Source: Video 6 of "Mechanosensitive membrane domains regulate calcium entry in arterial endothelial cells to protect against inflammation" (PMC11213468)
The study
The authors grow confluent monolayers of human aortic endothelial cells (HAECs) in flow chambers, expose them to controlled fluid shear stress, and study cell shape, membrane organisation, calcium signalling and inflammatory state.

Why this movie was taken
It films one field where shear stress is not uniform. Living HAECs expressing the calcium sensor GCaMP (green, brighter when calcium rises) were seeded on a Y-shaped slide and kept under unidirectional laminar flow for 48 hours before imaging. The field is where the flows converge, with shear stress rising from about 5 to about 20 dynes/cm2. Single panel, widefield fluorescence; the recording lasts 25 min, and the methods give one image every 3 s. No clock is visible in the frames supplied. Scale bar 100 µm. A yellow curved outline at the left edge is present in the last frame but not the first; it is unlabelled and probably marks the low-flow area, as a similar outline does in the related figure. Flow direction is not marked in these frames.

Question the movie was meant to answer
How do cell shape and calcium activity compare between parts of the monolayer under different shear stress?

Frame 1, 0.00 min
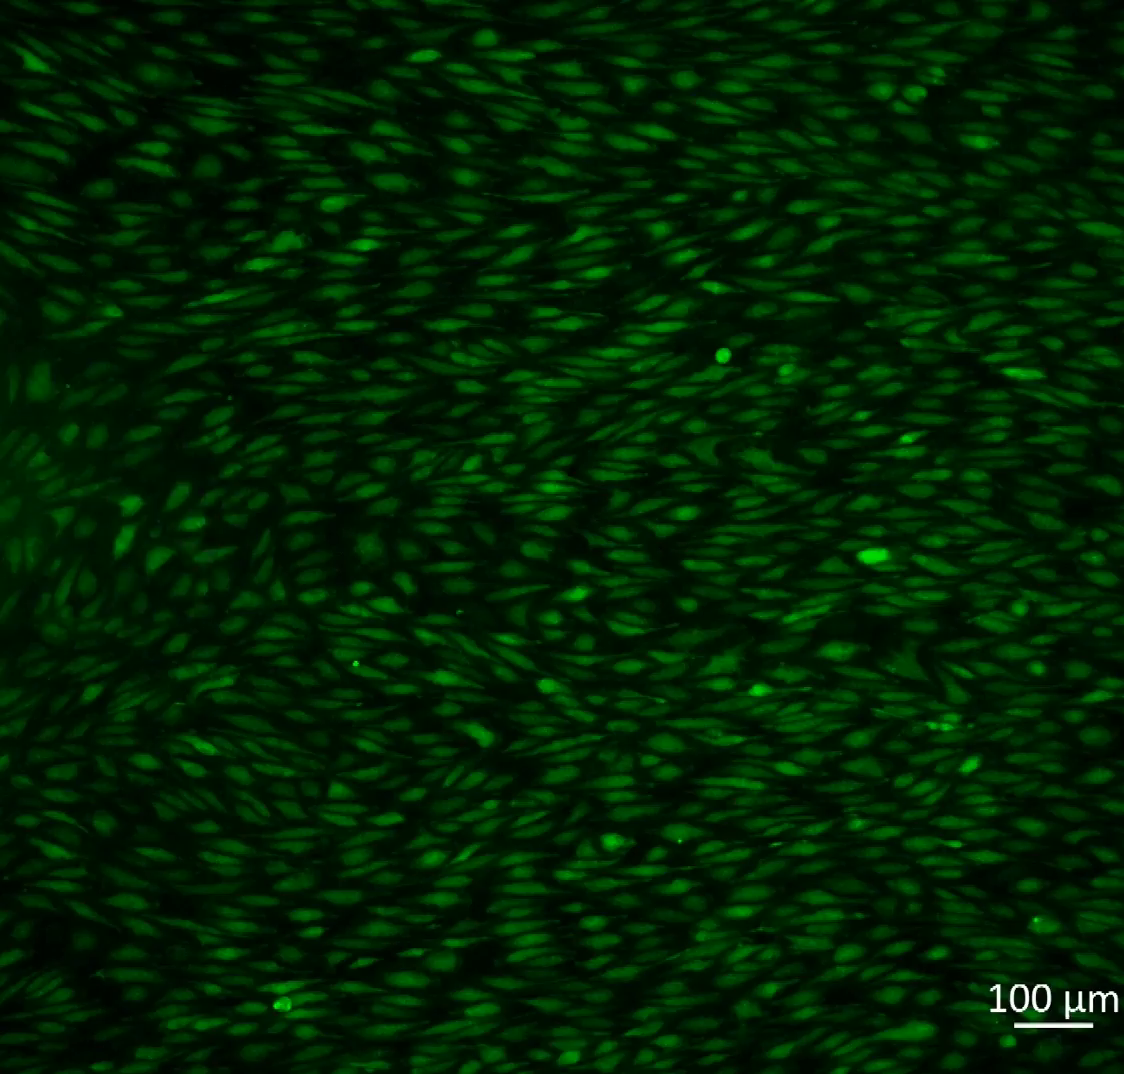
This is a confluent sheet of human aortic endothelial cells, the lining that separates blood from the artery wall and reads flow as friction on its surface. In other work, shear is sensed through junctional complexes (PECAM-1, VE-cadherin, VEGFR2), caveolae and channels such as Piezo1, TRPV4 and P2X4, the last opened by ATP the cells release. Calcium entering through channels or released from the ER activates eNOS, among other targets, while slower cytoskeletal remodelling aligns cells with sustained laminar flow. GCaMP reports cytosolic calcium in each cell, so the recording can ask whether neighbours adapted to different shear also signal differently.

After 48 hours the sheet already carries a record of local flow. Across most of the field the cells are spindle-shaped and share one long axis, as expected of flow-adapted endothelium. In a pocket at the left edge they are shorter, more polygonal and point in mixed directions, so this is probably the low-shear zone where the streams meet.

GCaMP is dim and fairly even in most cells, consistent with resting calcium; the few bright cells are scattered, and the small round one may be dying or detaching. Because brightness also depends on sensor expression and cell thickness, a single frame cannot show which cells are signalling.

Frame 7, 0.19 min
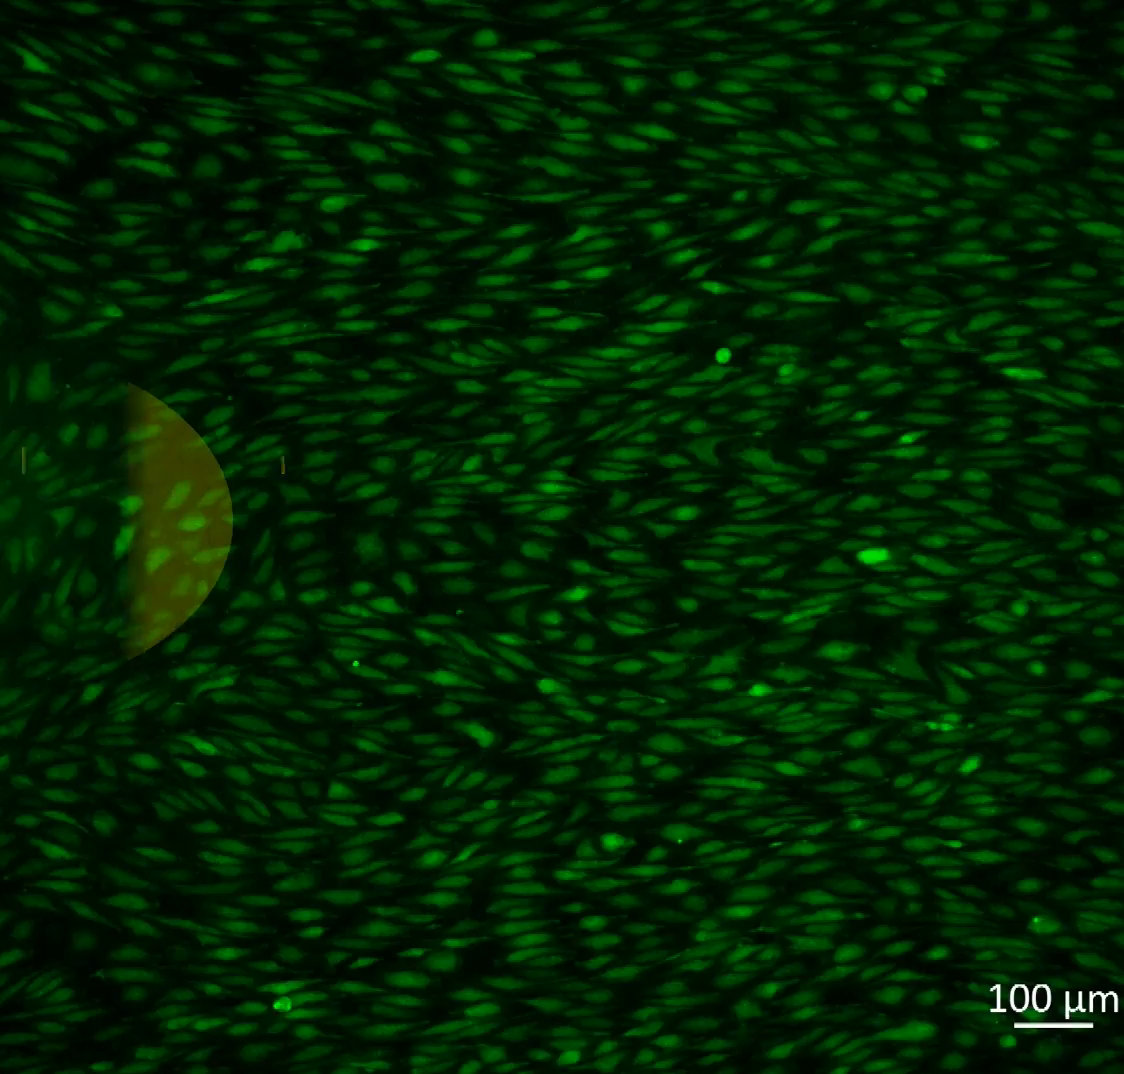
The endothelial cells show no detectable change in calcium or shape. The shaded crescent spreading over the pocket of short, mixed-direction cells is an annotation being drawn in, not a calcium wave: it has a smooth geometric edge that ignores cell borders, and GCaMP in the cells beneath keeps the same pattern. Its placement supports the earlier reading that this pocket is the low-shear zone, marked off from the aligned cells around it.

The stillness should not yet be read as calcium quiescence. About 11 s is too short for visible realignment, which takes hours in other work, but endothelial calcium transients typically rise within seconds and last for tens of seconds, so a sheet of this many cells might be expected to show a few. Every cell, including the brightest ones, looks the same throughout, so the authors probably held one image while adding the label, in which case no biological time has passed.

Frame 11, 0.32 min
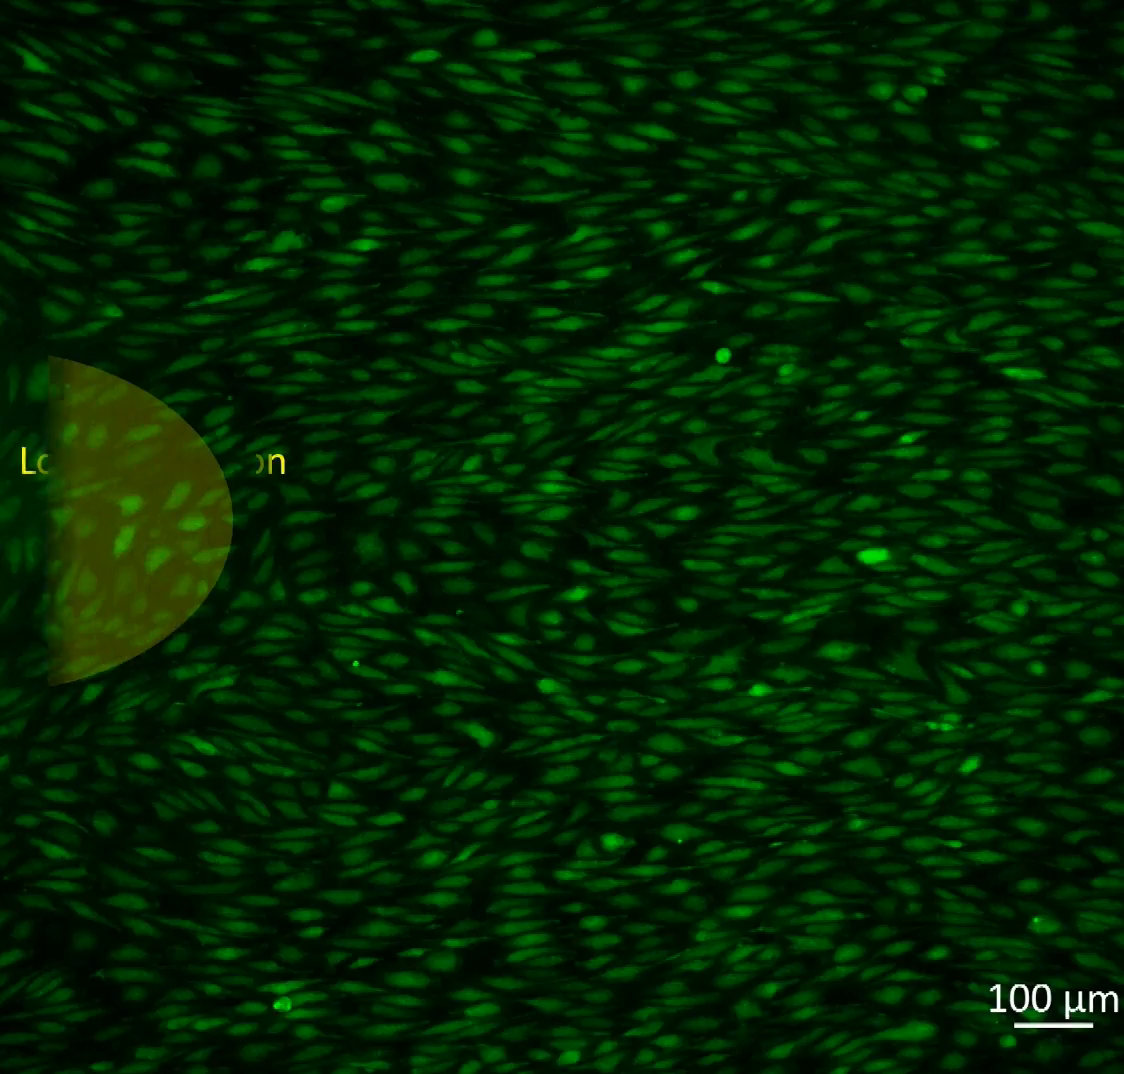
The endothelial sheet still shows no calcium event or shape change. The same cells stay bright, including the cluster inside the pocket, and none of their neighbours brightens or dims, so the sheet still gives no sign of a transient or a spreading wave. Only the overlay grows, and the partial lettering "Lo…on" now appearing beside it probably begins with "Low", which strengthens the low-shear reading of this pocket. The stillness remains better explained by a held image than by quiescent cells.

The marked border is sharper than the cells' own. Just beyond its rounded tip, cells are still short and point in mixed directions, and the shared long axis emerges only gradually farther into the sheet. That fits a graded response to rising shear, each cell probably aligning according to its local force and its neighbours' pull, rather than a switch at a single line.

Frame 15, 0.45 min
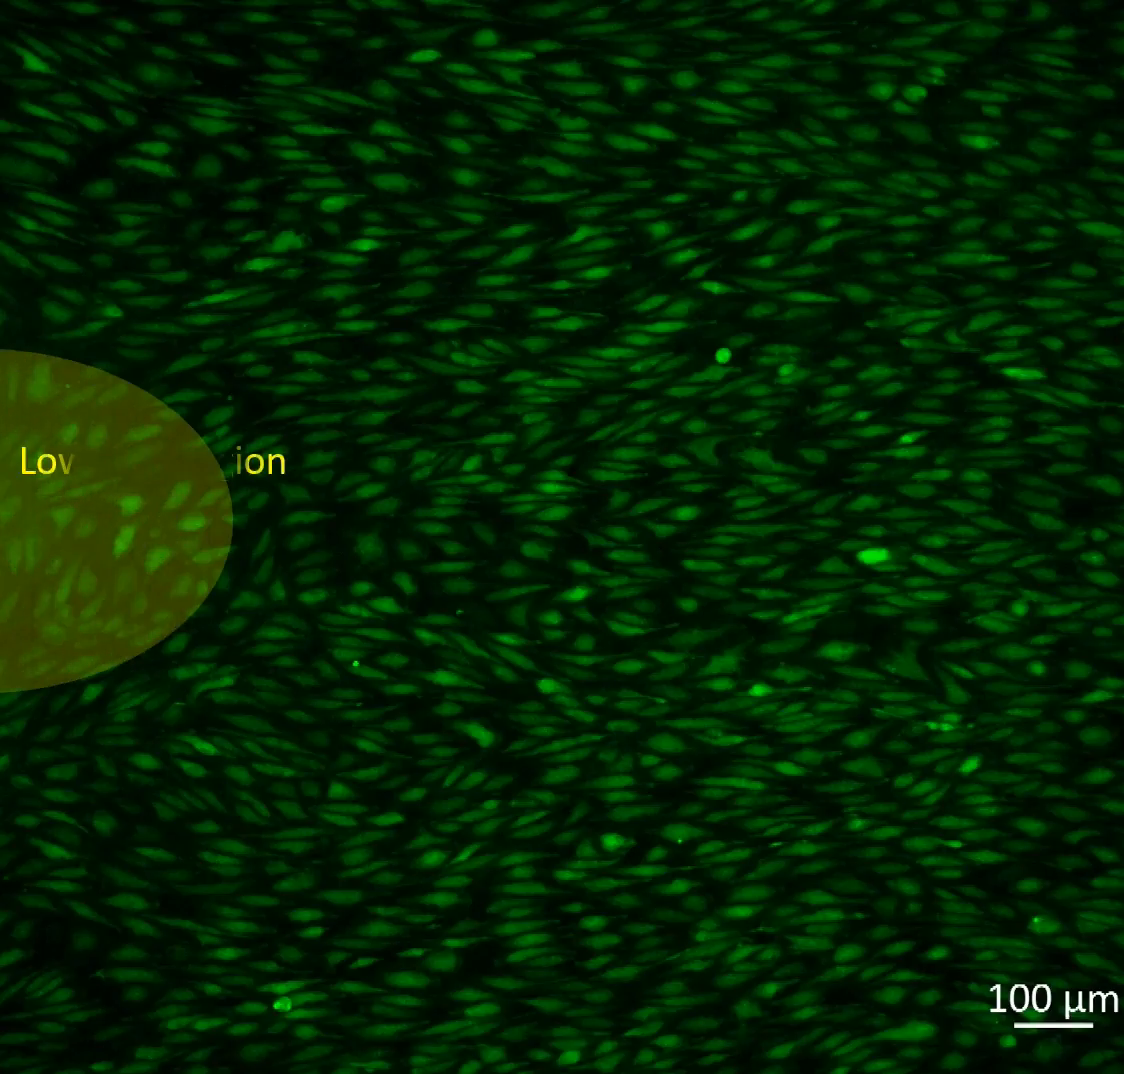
The endothelial sheet again shows no calcium transient or shape change: the bright cells in the pocket and the scattered ones among the aligned cells keep their brightness and outlines. This still fits a held image, so it says nothing yet about signalling in either zone. The label, now "Low…ion", probably reads "Low flow region". The shading adds its own brightness, so resting GCaMP inside and outside the pocket should not be compared here.

The completed outline shows the scale of the pattern. The pocket reaches about 300 µm into the field, only several cell lengths, so cells with quite different shapes belong to one continuous sheet. Some cells at its far edge and just beyond its tip lie almost crosswise to the shared axis. Near a flow junction, shear is probably too weak or too variable in direction to guide actin and junction remodelling, leaving packing and neighbour pull to set orientation; locally diverging flow could also contribute.

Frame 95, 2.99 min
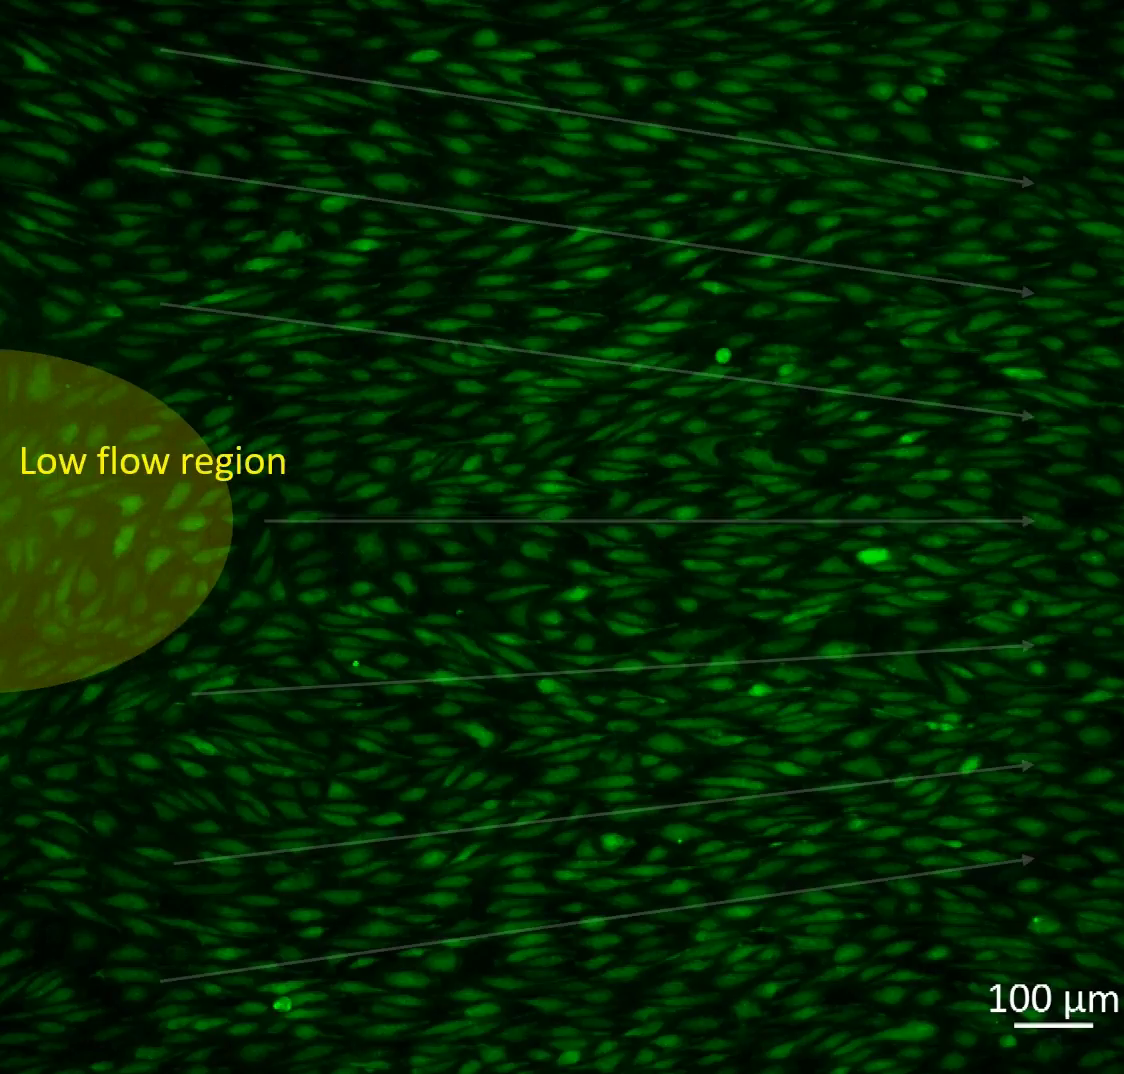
The endothelial cells still show no calcium transient or shape change: the same bright cells persist in the pocket and downstream, with no neighbour switching on or off. Such exact constancy over a nominal 2.5 min strengthens the case for a held image, so neither zone can yet be called quiet.

The added label confirms the pocket as the low-flow region, and the arrows being drawn in give the missing flow direction. The pocket lies upstream, at the fork of the Y, where fluid probably nearly stagnates; as the two streams converge and merge, shear rises downstream. Many downstream cells lie roughly along these arrows, consistent with flow-guided alignment, but close to the pocket some cross them at clear angles. Converging arrows weaken my earlier suggestion of locally diverging flow, leaving weak shear and pull from neighbours as likelier reasons for this disorder, although schematic arrows cannot show the force on each cell.

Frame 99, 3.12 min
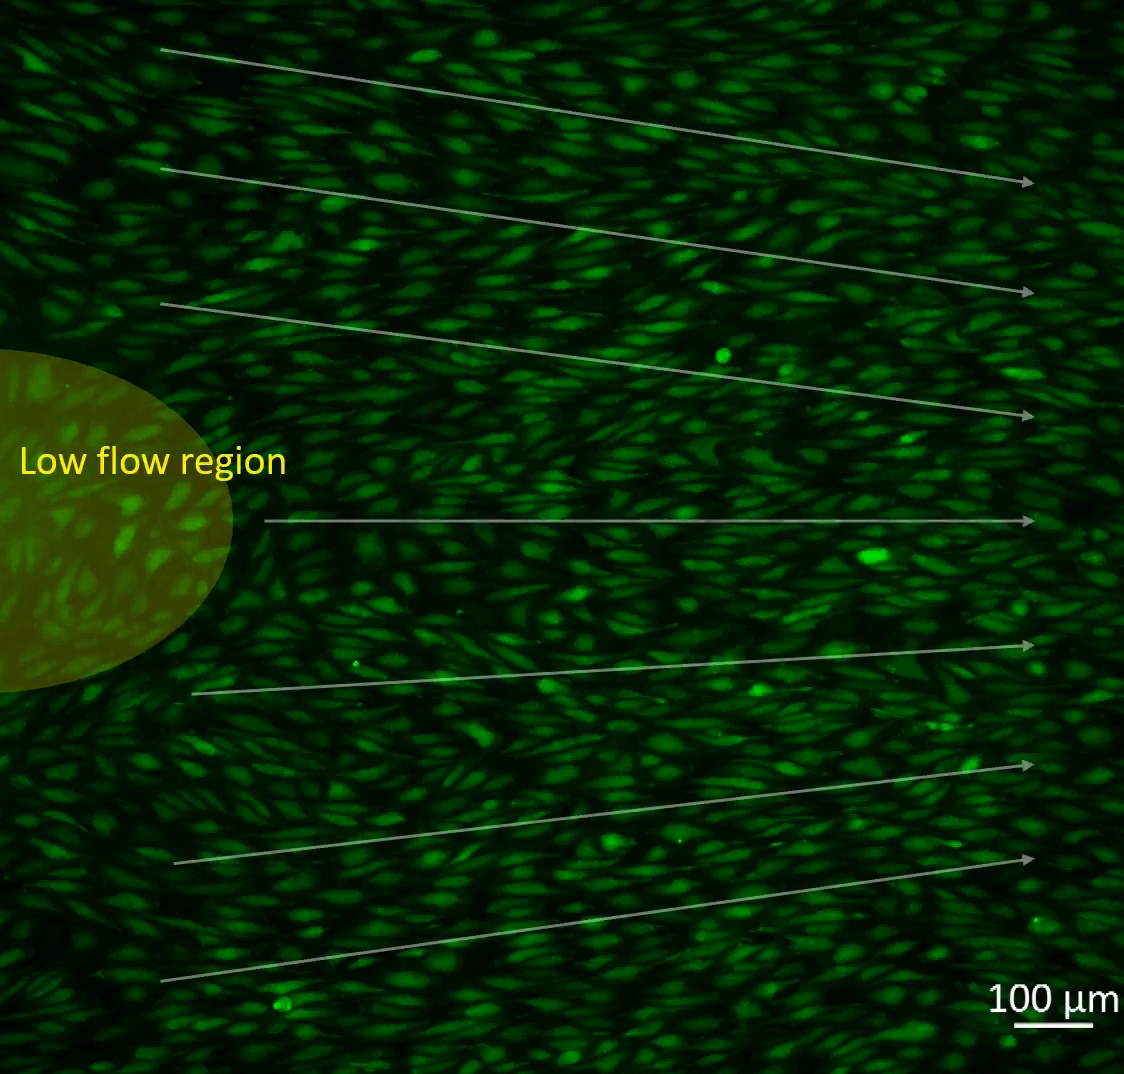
The endothelial sheet shows no calcium transient and no change in cell shape. The brightest cell downstream, a plump oval rather than a spindle, the small rounded cell and the cluster in the low-flow pocket all keep the same GCaMP signal and outline, while only the flow arrows grow stronger. This again points to a held image, so it cannot tell us whether either zone is signalling.

The clearer arrows do refine the alignment reading. Many downstream cells lie within a modest angle of the drawn flow (median about 9°, against about 35° in the pocket), but between the upper arrows some tilt the opposite way across it, even well away from the pocket. Alignment is therefore a bias across the population rather than a strict match in every cell. Each cell probably balances shear-guided actin and junction remodelling against tension from its neighbours, although the arrows are schematic and local streamlines may differ.

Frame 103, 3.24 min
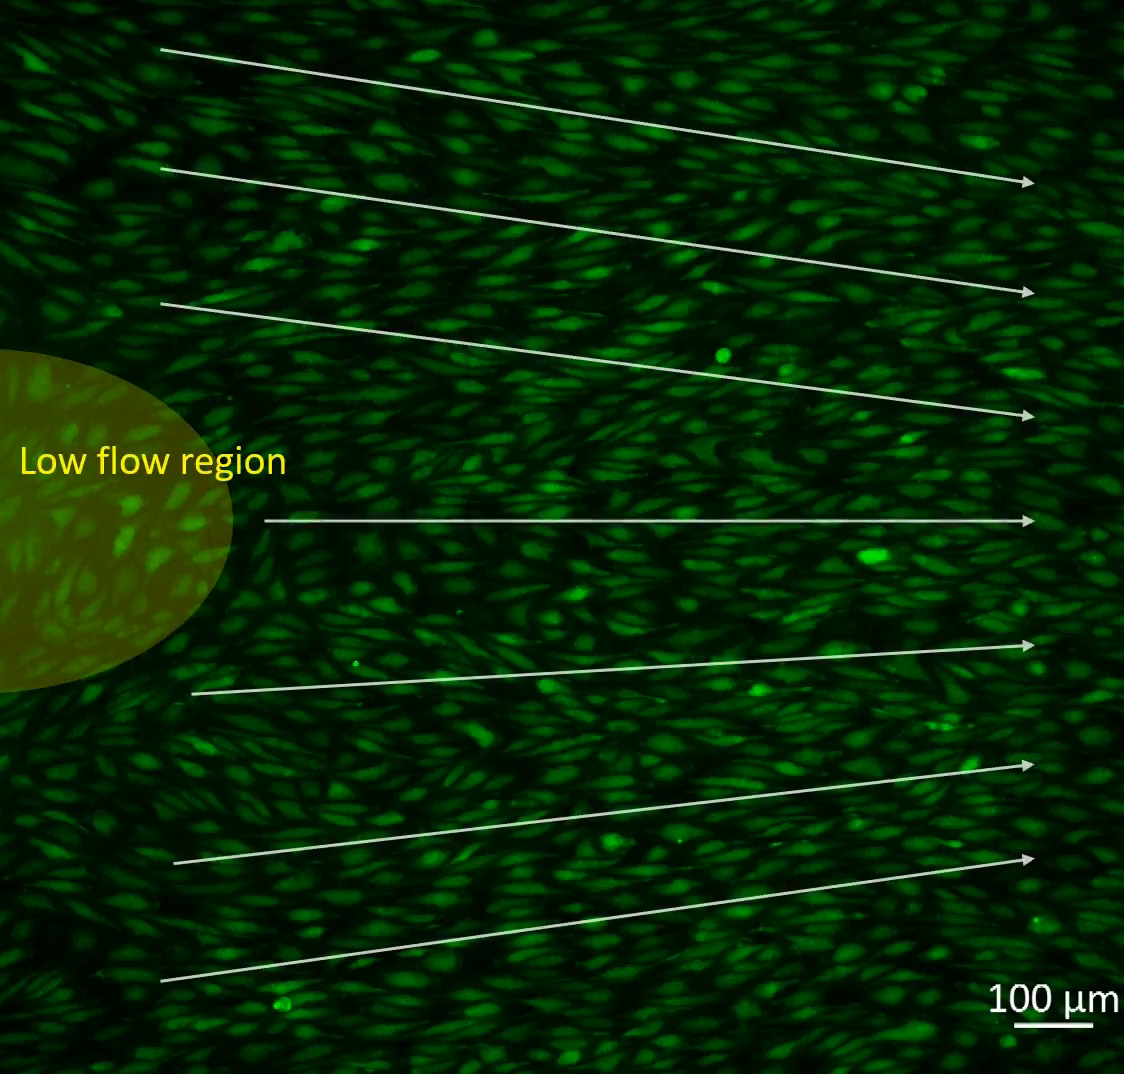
The endothelial cells show no calcium transient or shape change over these 7 s. The small rounded cell, the brightest oval cell and their dim neighbours keep the same GCaMP signal while only the arrows brighten to full strength, so this is still best read as a held image, with signalling in either zone untested.

The aligned zone does hold a local exception. Between the middle arrows, well downstream of the low-flow pocket, a few cells curve like crescents around dark, roughly cell-sized patches, while cells close by are straight spindles. The patches are probably cells with little or no sensor, or very thin, spread cells, because GCaMP outlines only the cells that express it; small gaps in the sheet cannot be excluded. Either way, the curved cells seem to fit their shape to what lies beside them, which supports the earlier idea that neighbours, as well as shear, set each cell's form.

